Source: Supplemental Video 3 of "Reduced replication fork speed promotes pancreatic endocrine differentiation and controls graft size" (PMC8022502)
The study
The authors differentiate human pluripotent stem cells toward insulin-producing cells in culture, expose them to compounds that interfere with DNA replication or the cell cycle, such as the DNA polymerase inhibitor aphidicolin (APH), and test differentiation, function and growth.

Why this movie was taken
It is one of six live-imaging movies (Supplemental Videos 1-6) following insulin-GFP in clusters with or without APH, starting on day 15 of differentiation, when APH was added. The cells are from the human embryonic stem cell line MEL1 with GFP reporting insulin expression. Neither the caption nor the visible labels say whether this movie is control or APH-treated. Single green fluorescence panel, 20x; printed text gives the interval number, position (Beacon 6 of 6), elapsed time and incubator readings. Frames are about 30 min apart; the clock reads 1 h in the first usable frame and 108 h in the last. No scale bar is visible in the frames shown.

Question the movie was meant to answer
Does insulin-GFP signal change in this field over time and, if so, when, where and how strongly?

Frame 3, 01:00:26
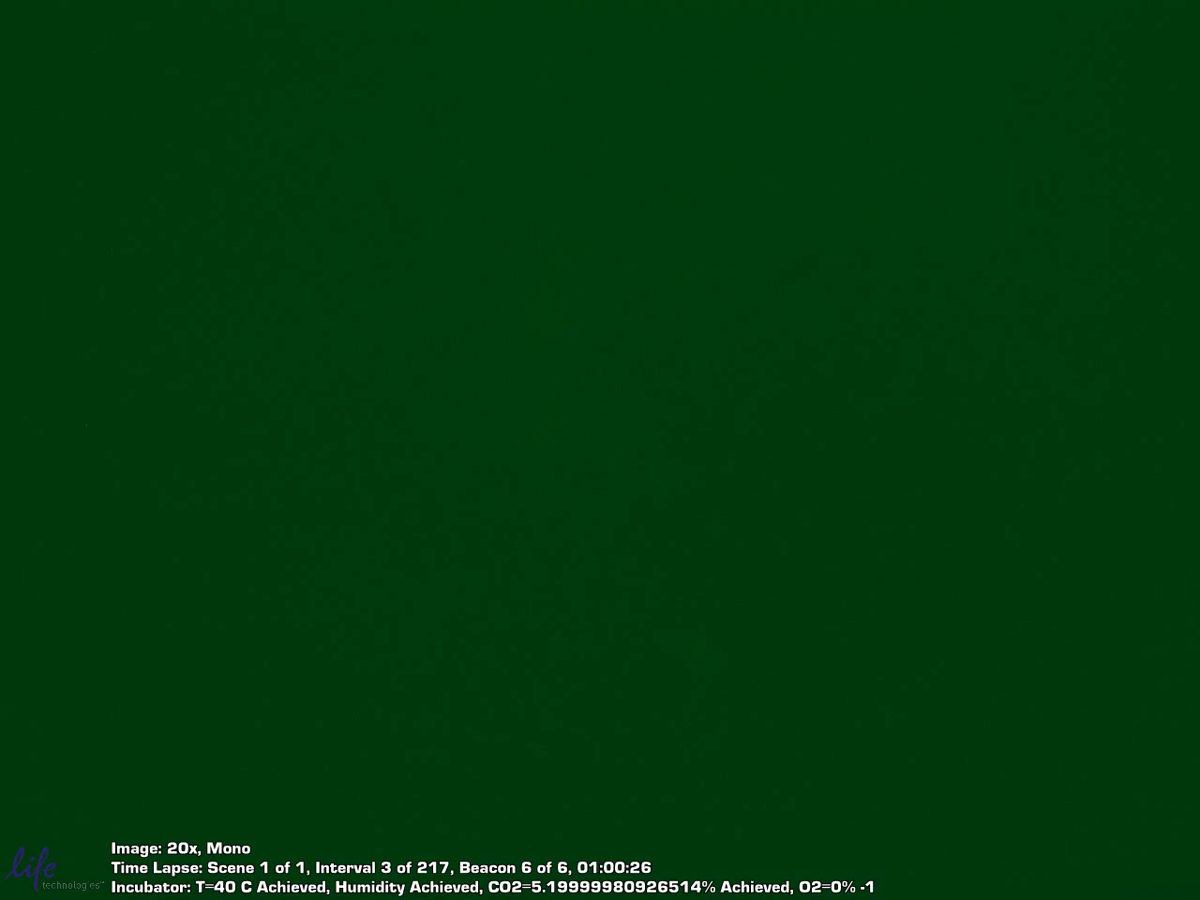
These human embryonic stem cells have been steered through gut-tube and pancreatic stages into clusters that, by day 15, should be mostly pancreatic progenitors, some probably committing to an endocrine fate. In normal development, a progenitor briefly raises the transcription factor NEUROG3, usually leaves the cell cycle, and then switches on hormone genes. A cell that becomes beta-like uses PDX1, NKX2-2, NEUROD1 and related factors to open and transcribe the insulin gene. In this MEL1 line GFP reports that transcription, with a delay of hours while the protein is made, folds and accumulates; it does not report insulin secretion or glucose response.

The experiment probes how DNA replication bears on this switch. Aphidicolin blocks replicative DNA polymerases, stalling S phase, so it could push progenitors toward differentiation, or harm them through replication stress. Which condition this field represents is not stated.

At 1 h almost no tissue shows insulin-GFP above a weak, uneven haze. Two very faint, blurred foci, one above and one below the middle of the field, sit at the edge of detection; they could be early insulin-expressing cells or autofluorescence. Elsewhere the insulin gene is off or too weakly active to detect. Unlabelled cells are invisible in this channel, so the frame cannot show how many cells are present or their health.

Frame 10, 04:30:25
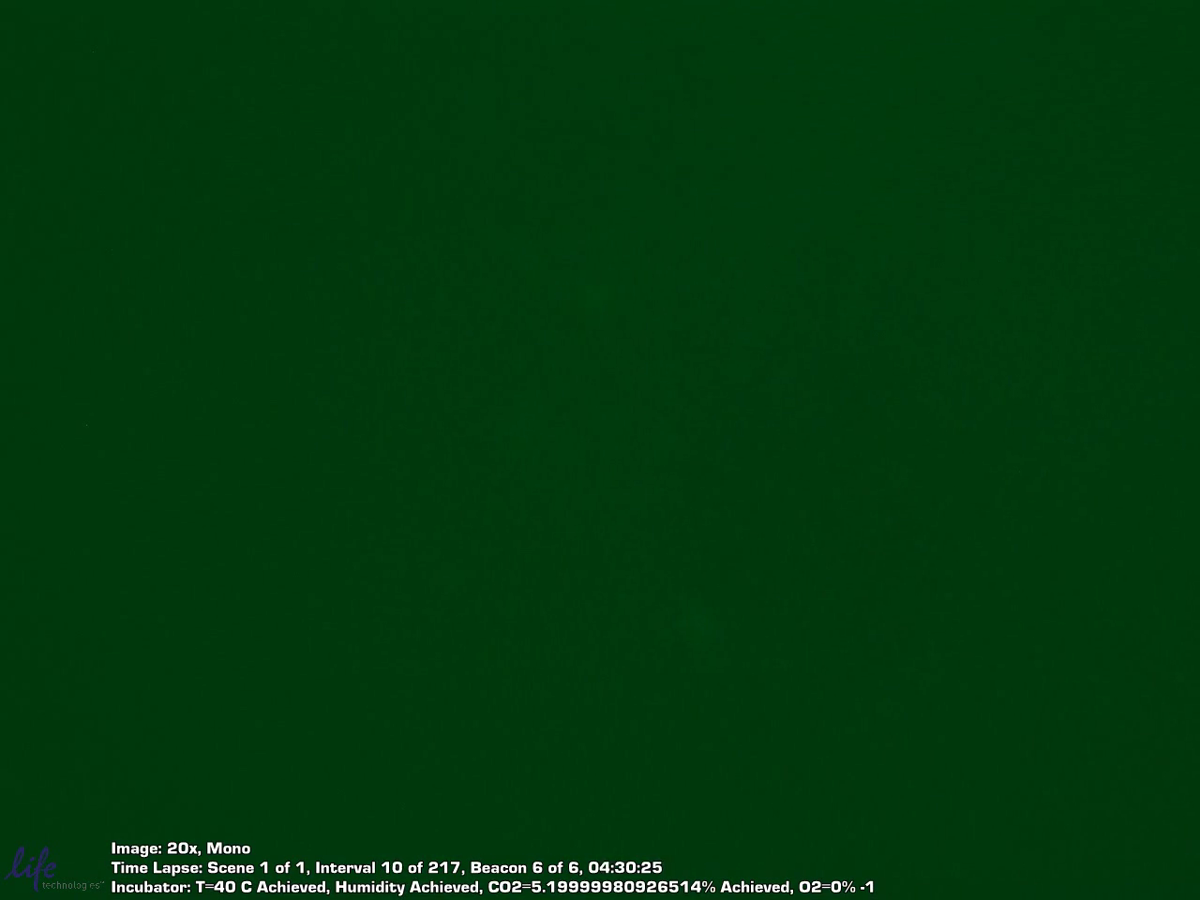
The insulin gene has not visibly switched on across this field in these 3.5 h. Most of the tissue stays indistinguishable from the uneven background, whose broad shifts come and go between frames and so do not report transcription.

The two faint foci persist and are about equally weak. The lower one stays nearly in place, whereas the upper one drifts steadily toward the right by well over a cell diameter. Different paths rule out stage drift as the only cause, and steady travel fits a migrating cell better than noise or a fixed autofluorescent scrap. The simplest reading is that each is one or a few cells that already held a little insulin-GFP when filming began, lying out of focus; only sustained brightening would confirm it.

Little change is expected this early in either condition. Aphidicolin can stall S-phase cells quickly, but a progenitor must still pass through the endocrine program and accumulate mature GFP. This quiet interval therefore cannot tell control from treated.

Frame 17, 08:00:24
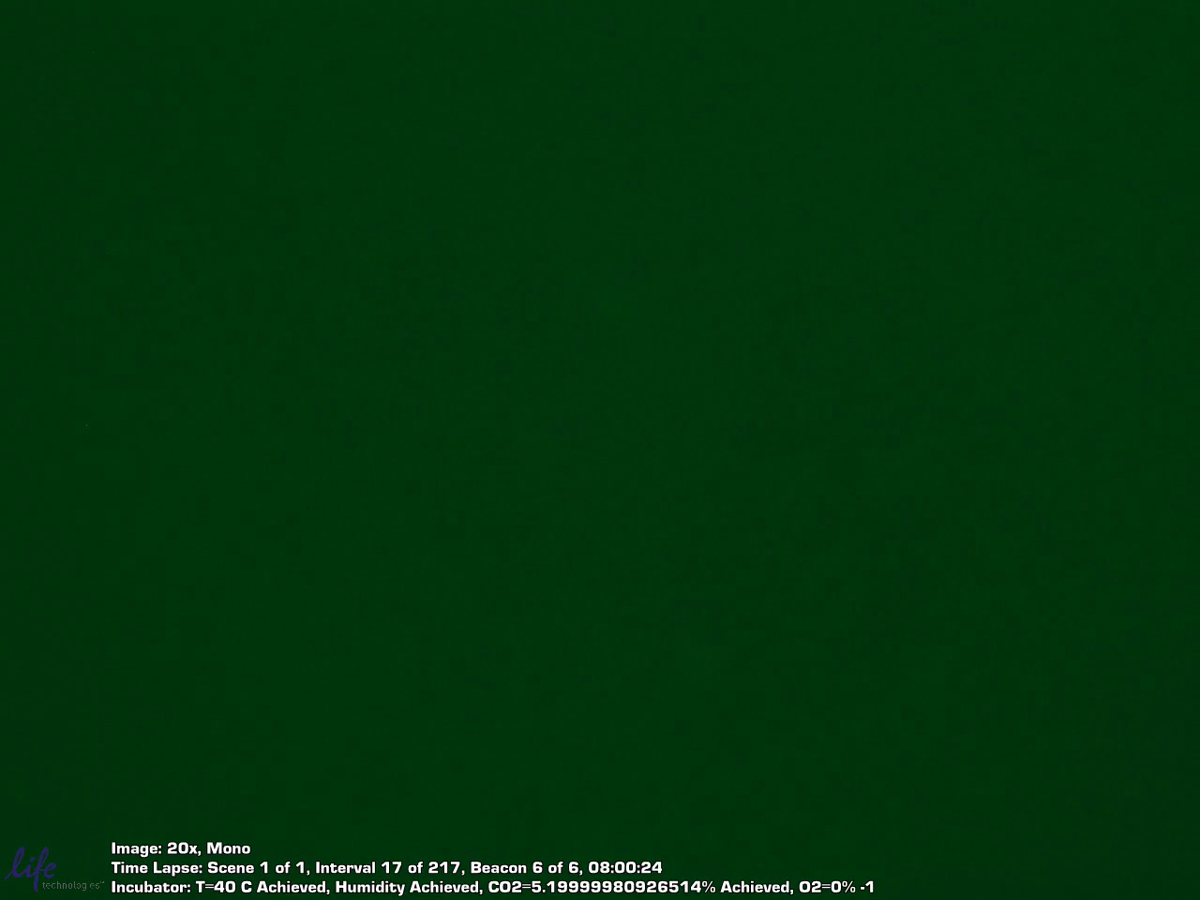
The cells still show no clear insulin switch-on by 8 h. The two faint foci remain, but neither has brightened: both fade together toward the detection limit, while the upper one continues its slow drift to the right. A cell rapidly building up GFP should have grown steadily brighter, so output in these sources must be low or their depth unfavourable.

Nor does the fading show that a cell turned insulin off. GFP usually persists for many hours after transcription stops, and two separated sources losing contrast together point to focus or the detection limit rather than to a cell dying or switching off its gene. The background dims over the same interval, so there is no field-wide gain hidden in the haze.

Progenitors could be stalling in S phase or starting the endocrine program unseen, since this reporter registers only the late insulin step.

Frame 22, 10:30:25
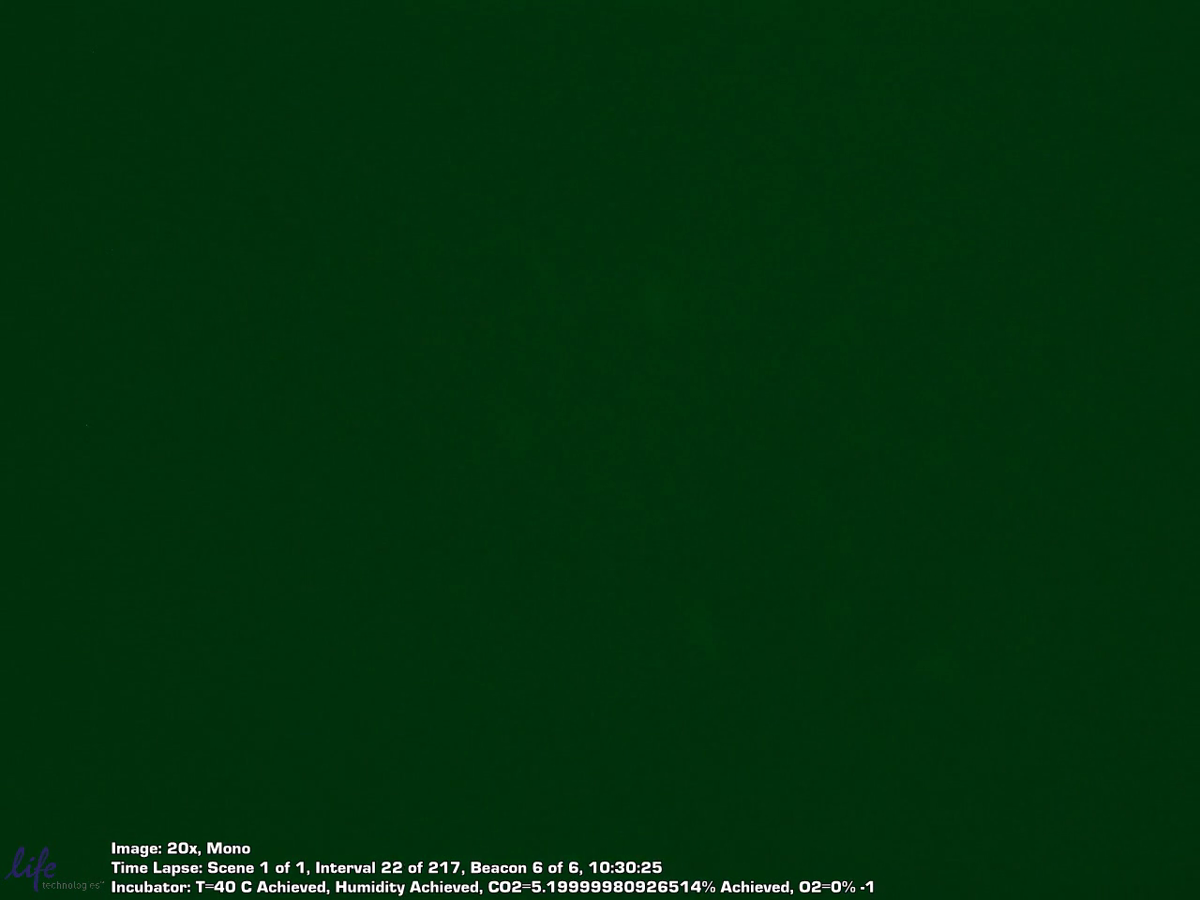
A few more cells may be starting to show insulin-GFP, but a switch-on is not yet established. By 10.5 h both original foci stand out better, and two weak new sources have appeared below and to the right of the lower one. Most of the field stays at background, which dimmed slightly, so a general rise in haze does not explain these foci, though less haze may help reveal them.

The lower focus has stayed nearly in place since the start, while the upper one has kept moving right, by about two cell diameters in this interval and four since the first hours. Persistence on separate paths favours living cells, at least one of them migrating, over noise or debris. The brightening could still be a move toward focus as easily as new GFP.

If these are beta-like cells, they probably committed before day 15, because passage from NEUROG3 to mature reporter usually takes longer than 10 h. Such early signal would say little about aphidicolin.

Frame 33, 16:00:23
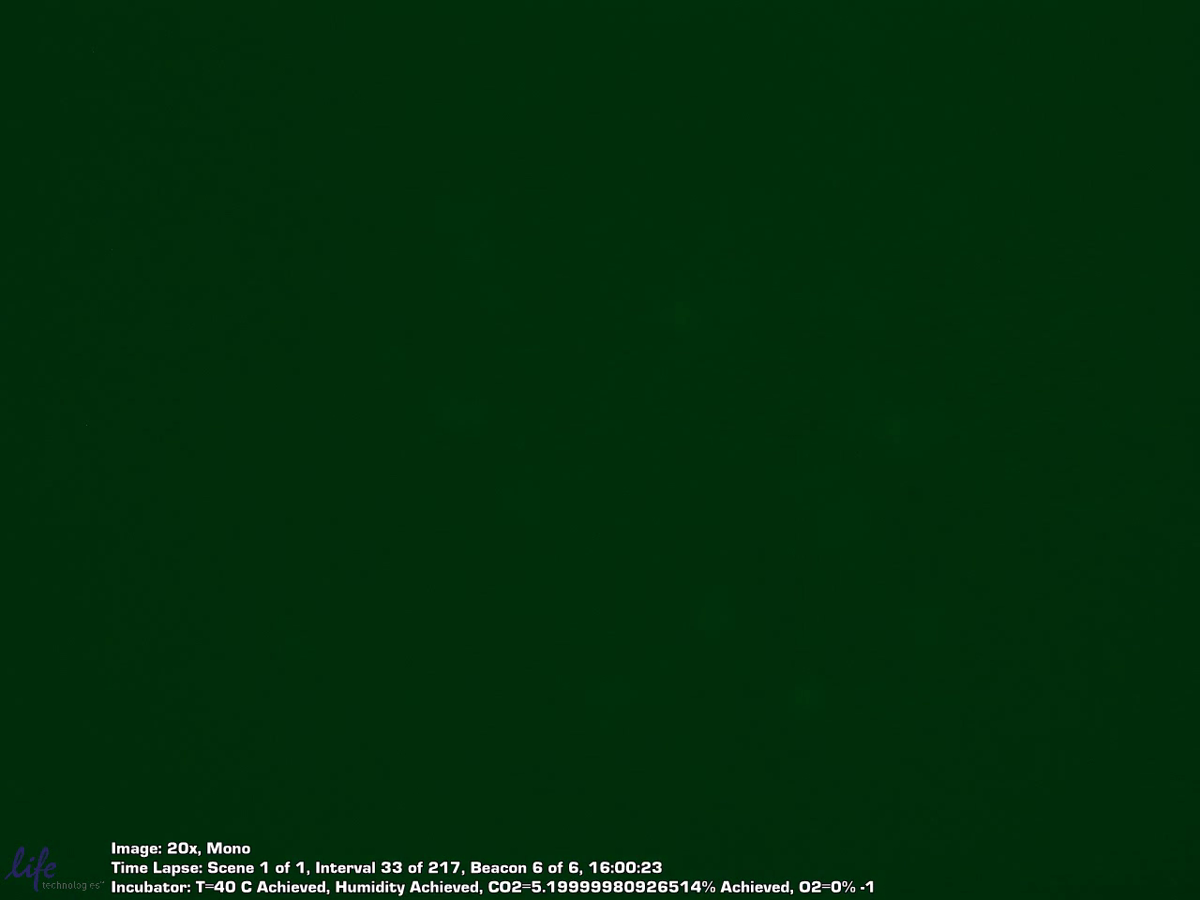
Insulin-GFP is probably beginning to accumulate in a scattered minority of cells. By 16 h the two original foci persist, the upper one still moving slowly right and the lower one in place, and further sources have become faintly detectable: one left of the upper focus, one to its right, besides the few already emerging around and below the lower focus. The background is slightly dimmer, so a general rise in haze cannot explain them, although less haze could unmask weak cells that were already there.

Neither original focus has clearly brightened. The change is therefore in the number of detectable spots more than in output per cell. Separate spots would fit cells reaching insulin transcription individually, as expected if each entered the NEUROG3 program at its own time. Clusters settling toward focus, or autofluorescent dying cells, remain possible, but the continued travel of the upper source fits a living cell.

Most of the field is still at background. Signal this weak and early cannot reveal whether aphidicolin is present.

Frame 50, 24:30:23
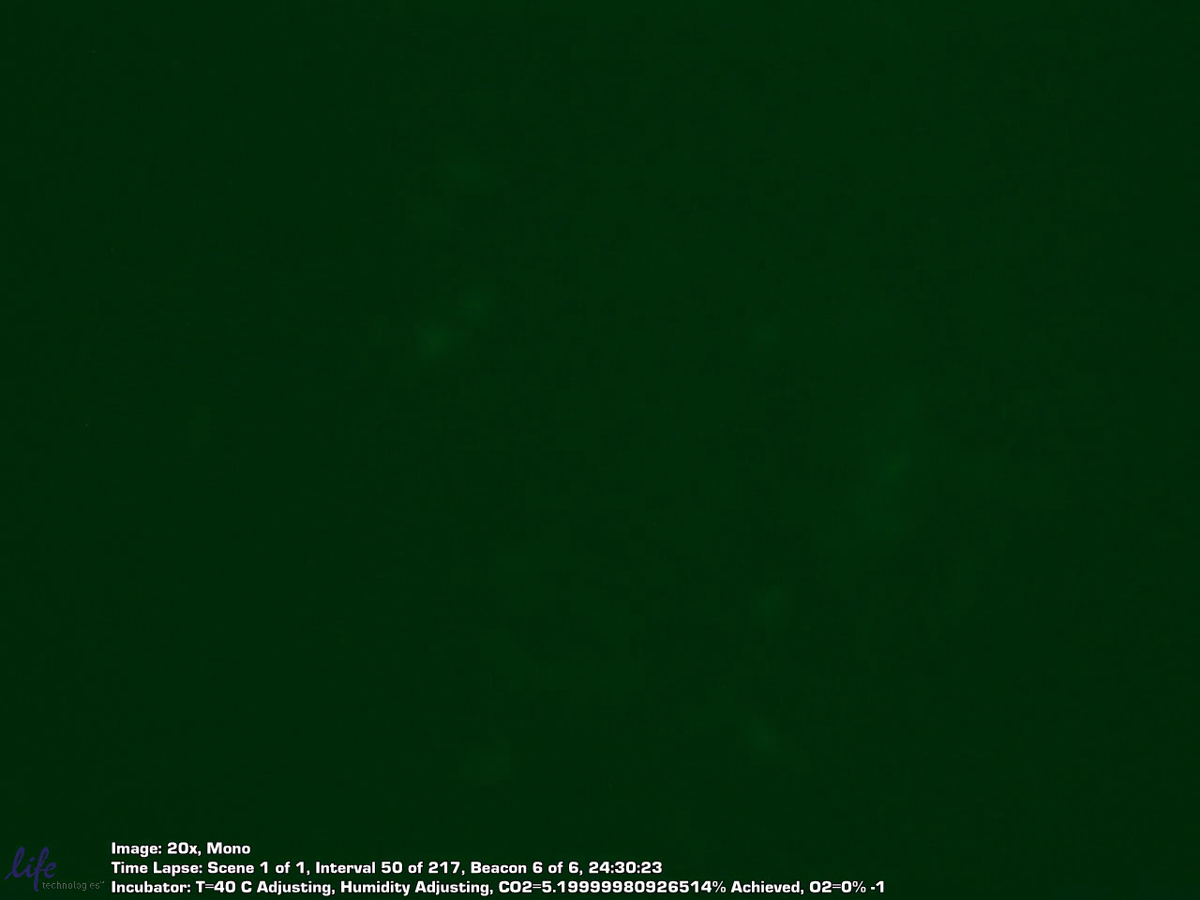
A small group of cells left of centre is probably now accumulating insulin-GFP. By 24.5 h its focus, only a faint smear at 16 h, is the strongest in the field. The weaker neighbour beside it, if matched correctly, was a separate source that approached from the upper right between about 20 and 24 h, so the group formed partly by cells coming together. The focus strengthened mainly in the last two hours while the background dimmed slightly, which favours reporter build-up over haze, though a rise toward focus could also brighten it.

The other sources remain weak. The original upper focus has gained little but has moved about three more cell diameters to the right, toward a weak patch right of centre, and two lower sources have drawn together. Such separate paths argue against stage drift and point to individual cells migrating rather than whole clusters shifting.

The timing now fits cells that were already in the endocrine program when filming began, switching on insulin one by one. Most tissue remains undetectable, and nothing yet identifies aphidicolin treatment.

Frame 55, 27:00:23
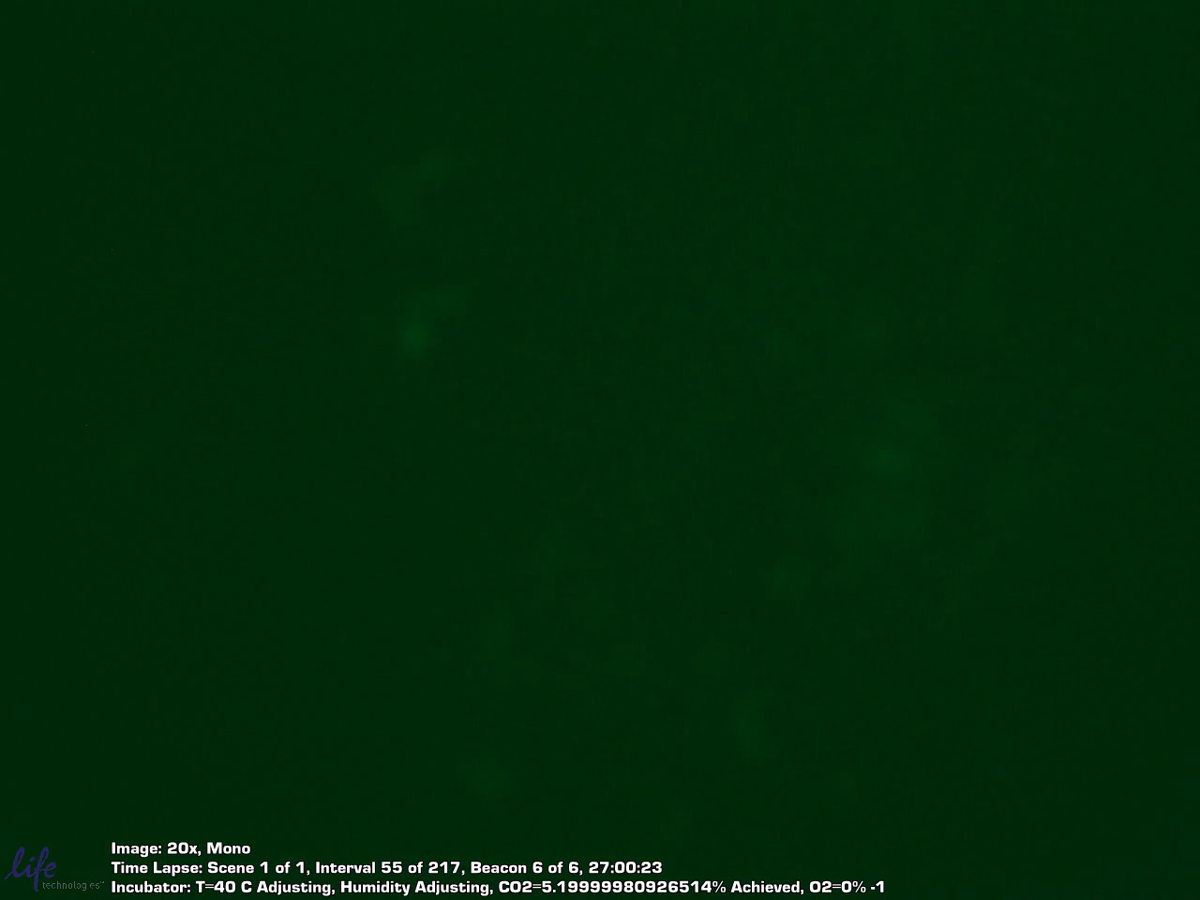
The left group is probably sustaining its insulin-GFP. Its main focus remains the strongest in every frame to 27 h, becoming slightly more distinct and staying joined to its weaker neighbour. The gain is small and not steady, so it supports a living source with a lasting reporter more than fast accumulation; a change in depth could produce the same gain.

To the right of centre, a weak focus has become a broader, patchy area against a slightly dimmer background. Several adjacent cells may be nearing detectable insulin transcription there, or a cluster holding weak GFP may be turning toward focus.

The left group and a fainter group just above it shift gradually left together, as if carried in the same tissue. The original upper focus, followed from the first hours, moves the other way and now lies near the patchy right-hand area, having crossed about ten cell diameters since filming began. This excludes simple stage drift and fits a single migrating cell passing through tissue that is itself slowly moving.

Output remains low and confined to a minority, with nothing that identifies aphidicolin.

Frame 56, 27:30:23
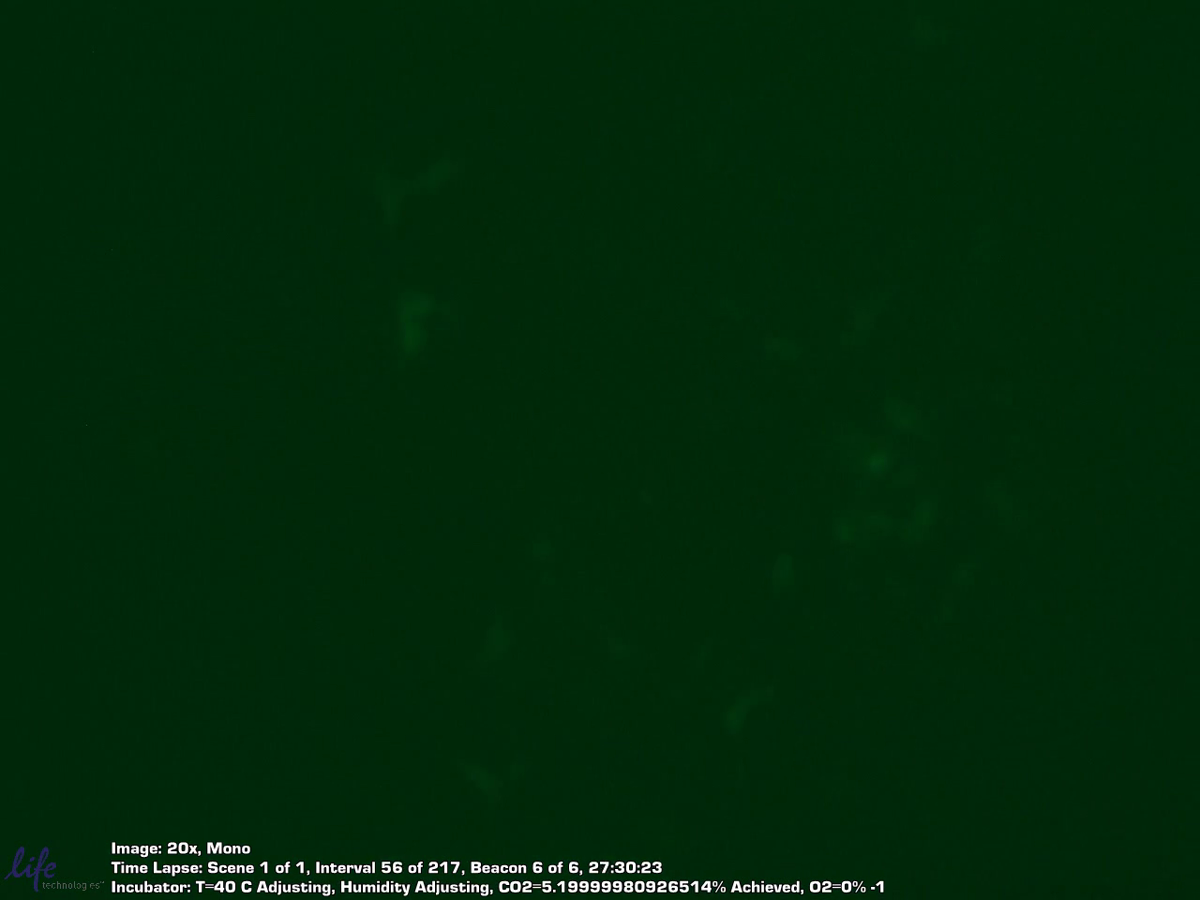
The scattered cells already held insulin-GFP, and this half hour mostly makes them easier to see. Sources across the whole field sharpen together between 27 and 27.5 h, including the upper and left groups, the right-hand area and the lowest foci. Separate cells are unlikely to raise insulin transcription in step within 30 min, and GFP needs time to mature, so a change in focus is the likely cause.

The patchy right-hand area now resolves into one compact bright source with several weaker ones around and below it. This supports a cluster already containing several weak GFP-positive cells over adjacent cells just reaching detection, and suggests the left group's earlier lead partly reflected focus. Several sources are elongated or curved, which fits single cells or short rows of neighbours better than rounded dying cells, though the blur leaves this uncertain.

Insulin expression therefore looks more widely scattered than it did, but still weak and mosaic. Better focus may also explain some of the earlier rise in spot number.

